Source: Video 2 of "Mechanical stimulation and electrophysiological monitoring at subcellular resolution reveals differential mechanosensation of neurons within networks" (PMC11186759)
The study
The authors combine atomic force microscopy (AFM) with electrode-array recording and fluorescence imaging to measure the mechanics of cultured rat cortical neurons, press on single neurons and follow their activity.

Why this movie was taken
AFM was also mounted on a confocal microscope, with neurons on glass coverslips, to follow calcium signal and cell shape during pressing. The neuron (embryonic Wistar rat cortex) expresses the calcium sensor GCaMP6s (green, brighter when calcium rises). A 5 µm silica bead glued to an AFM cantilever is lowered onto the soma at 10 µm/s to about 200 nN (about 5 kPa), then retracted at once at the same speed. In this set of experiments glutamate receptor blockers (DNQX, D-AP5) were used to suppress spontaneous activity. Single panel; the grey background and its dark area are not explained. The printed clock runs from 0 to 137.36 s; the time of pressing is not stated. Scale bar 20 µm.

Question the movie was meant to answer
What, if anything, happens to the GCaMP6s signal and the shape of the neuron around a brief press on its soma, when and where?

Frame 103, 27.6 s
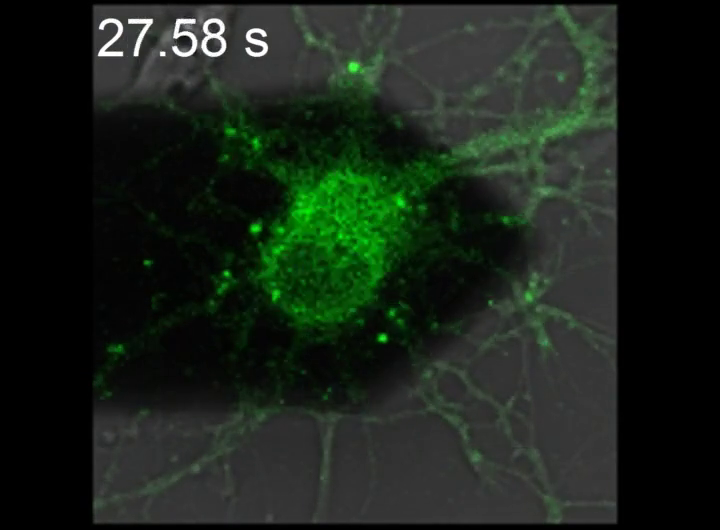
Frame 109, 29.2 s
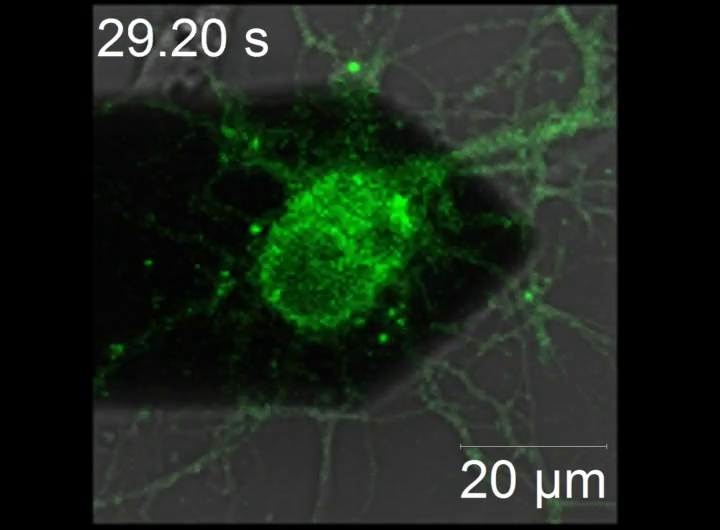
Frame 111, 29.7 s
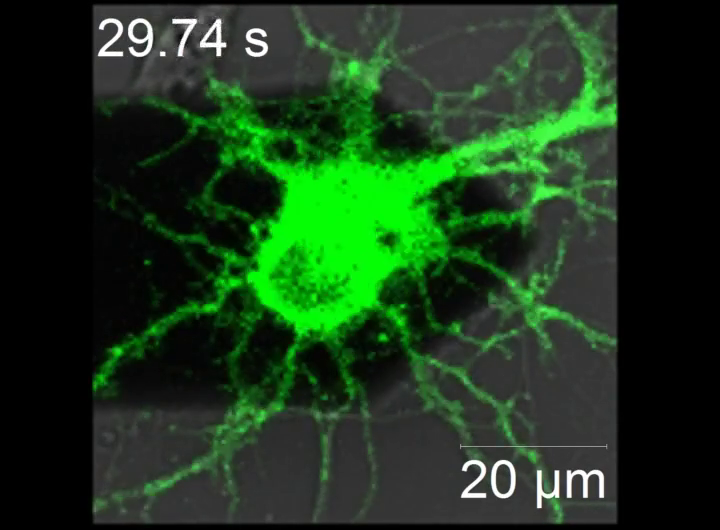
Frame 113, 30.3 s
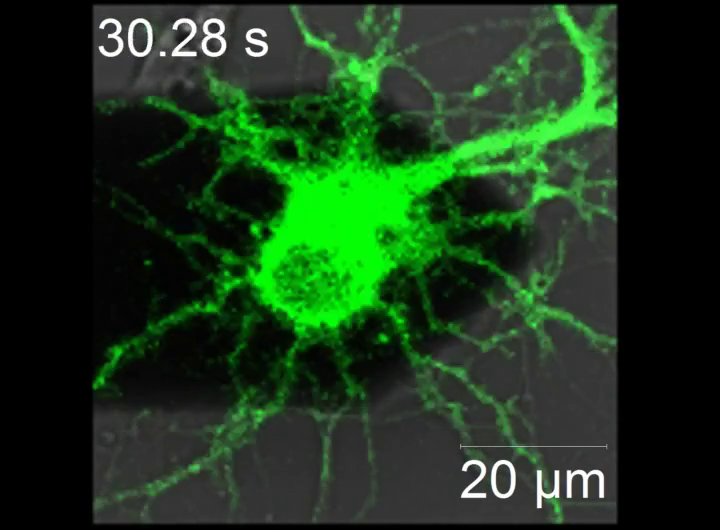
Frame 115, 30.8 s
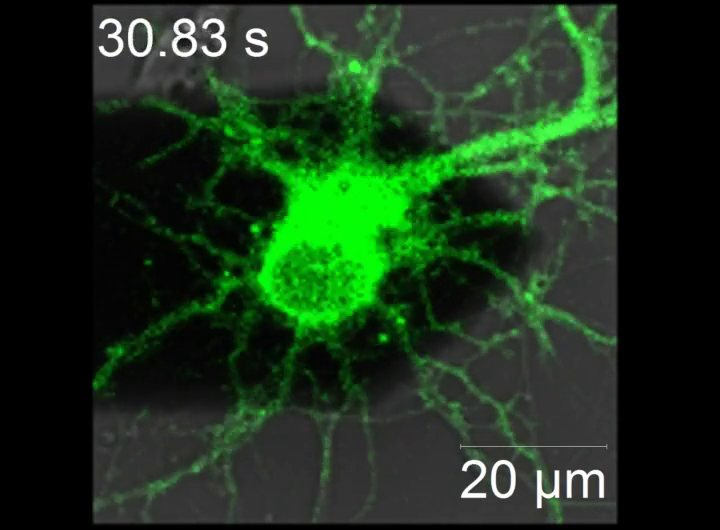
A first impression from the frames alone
The calcium rise is all-or-none and falls at the turning point of the press, so release is as possible a trigger as compression. The frames show the soma yielding at 28.9 s, bulging at 29.2 s and opening a pit at 29.5 s, while GCaMP6s in the neurites is still at baseline. By 29.7 s most of the soma is saturated and nearly all labelled neurites in view are lit. The cantilever's shadow is sharpest at 29.5 s and then softens. At the stated 10 µm/s each frame step is about 2.7 µm of travel, so the cell took up several micrometres of indentation with little calcium and then answered suddenly. Inference: the response has a threshold (depth, tension or depolarisation), or it is set off by reversal of load or bead pull-off. My notes record another neuron in the paper's sustained-press movie that flattened with almost no rise, which also suggests that arrival of load alone is not enough.

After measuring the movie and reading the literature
Pressed neuron lights up just after peak press
In one press of one cultured rat neuron, the cell dented while its branches stayed dark, then its whole visible tree brightened within about a tenth of a second at about the time the bead reversed; this is the delay after peak force that the paper already measured electrically, and the movie cannot tell pressing from letting go as the trigger.

What cannot be decided comes first. This is one press of one neuron, without a synchronised force trace, so neither 'all-or-none' nor the choice between loading and release can be tested in it.

The sequence itself is real. The pressed flank brightens in frames 107-109 and a pit opens in frame 110, where the spot falls to 0.17 of baseline, while neurites remain at 1.01. In the next frame they are at 3.6 times baseline, then 4.0. It is the only calcium event in 510 frames, and few neurite pixels are clipped. The soma is not quite silent beforehand: it gains 12-22% in frames 109-110. In the 5 kPa static-press movie the soma steps up 10-13% on loading and reverses at release, with no neurite rise, so flattening is a sufficient account, but early calcium is not excluded.

Inside frame 111 the rise grows from the top of the image downwards. In 96 tiles it depends on row and not on distance from the pit, as expected when a scan line sweeps down a near-synchronous rise. Onset is then near the start of frame 111. The cantilever's shadow places reversal at 110.2-110.6 in the cleaner lower bands, giving a lag of 0.1-0.2 s. Upper bands give 111.0 to 113.6 and contradict this, so the order is uncertain by about a frame.

The paper supplies the likely explanation. Its spikes follow the setpoint by 130 ms on average, with a wide spread; the plotted median is shorter and at least 1 of 15 comes before setpoint. Because the bead reverses after about 10 ms, a delayed answer to loading must often appear during retraction. In the neuron of Fig. 4b, pressed slowly, firing starts about 20 s before reversal, so release is not required there. The response thresholds are also already reported.

Release remains possible in this cell. Force collapses within about 0.2 s of reversal in the paper's example, and enteric neurons do fire on unloading (PMC4569744). The silent release in Video 3 (0 of 1) is weak evidence because force relaxes during the hold.

I therefore put a delayed, thresholded response to loading at 0.72, and release or pull-off at 0.13. The movie adds only a finer timing of a response that the paper already reports. Synchronised force with independently varied loading and unloading speeds would be the deciding experiment.

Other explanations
(1) Fast unloading or bead pull-off as trigger. For: estimated onset after reversal; in the paper's example force collapses within about 0.2 s of reversal and turns slightly adhesive; myenteric neurons fire on loading and on unloading (PMC4569744). Against: Fig. 4b (1 neuron) and the pre-setpoint spike(s); 0 of 1 release in Video 3 evoked a neurite rise, a weak test because force relaxes during a hold; 4% of 27 neurons responded to 100 um/s plus hold, which also ends in retraction. 0.13.
(2) Membrane leak at the pit. For: rise follows the pit, and the pit site stays dimmer than its ring for many frames (0.62-0.67 in 111-116, 0.83-0.91 at 165-500; the early values are affected by clipping). Against: no gradient with distance from the pit; neurites are back to 0.95 by frame 141. 0.08.
(3) Focus, flattening or display. Can explain the 10-40% soma and rim changes before the jump, not a 3.6-4-fold neurite rise away from contact. 0.02.
(4) Coincident spontaneous event. Against: only 1 event in 510 frames, at the press, with glutamate blockers. 0.03. Remainder: other.

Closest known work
PMC11186759 (source, opened: passages and figures): same assay; already has response at setpoint, its latency, and force thresholds. PMC4569744 (opened, passages): nearest for release; myenteric neurons spike on application and again on retraction of a von Frey hair with similar burst frequency; peripheral neurons, different tool, voltage-dye readout. PMC2922334 and PMC5960674: abstracts only. The paper's ref. 11 was searched for and not found. Left as new: only a sub-frame timing of this one published movie, and the absence of a distance gradient in its rise.

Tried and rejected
Fixing the order of reversal and onset: not achieved; bands above row 230 contradict the lower ones under two masks and two colour channels. Soma amplitude: clipped. Spread of calcium from the pit: tested in 96 tiles, no distance effect; below row 200, 104 tiles, far tiles are if anything slightly higher (1.13 versus 1.02), consistent with earlier peak and decay rather than spread, but not explained further. Time of bead detachment from pit recovery: not usable, the pit site never fully returns and its surround is clipped. Video 3 release as a decisive control: rejected as weak. Two scripts ran out of memory and were redone.

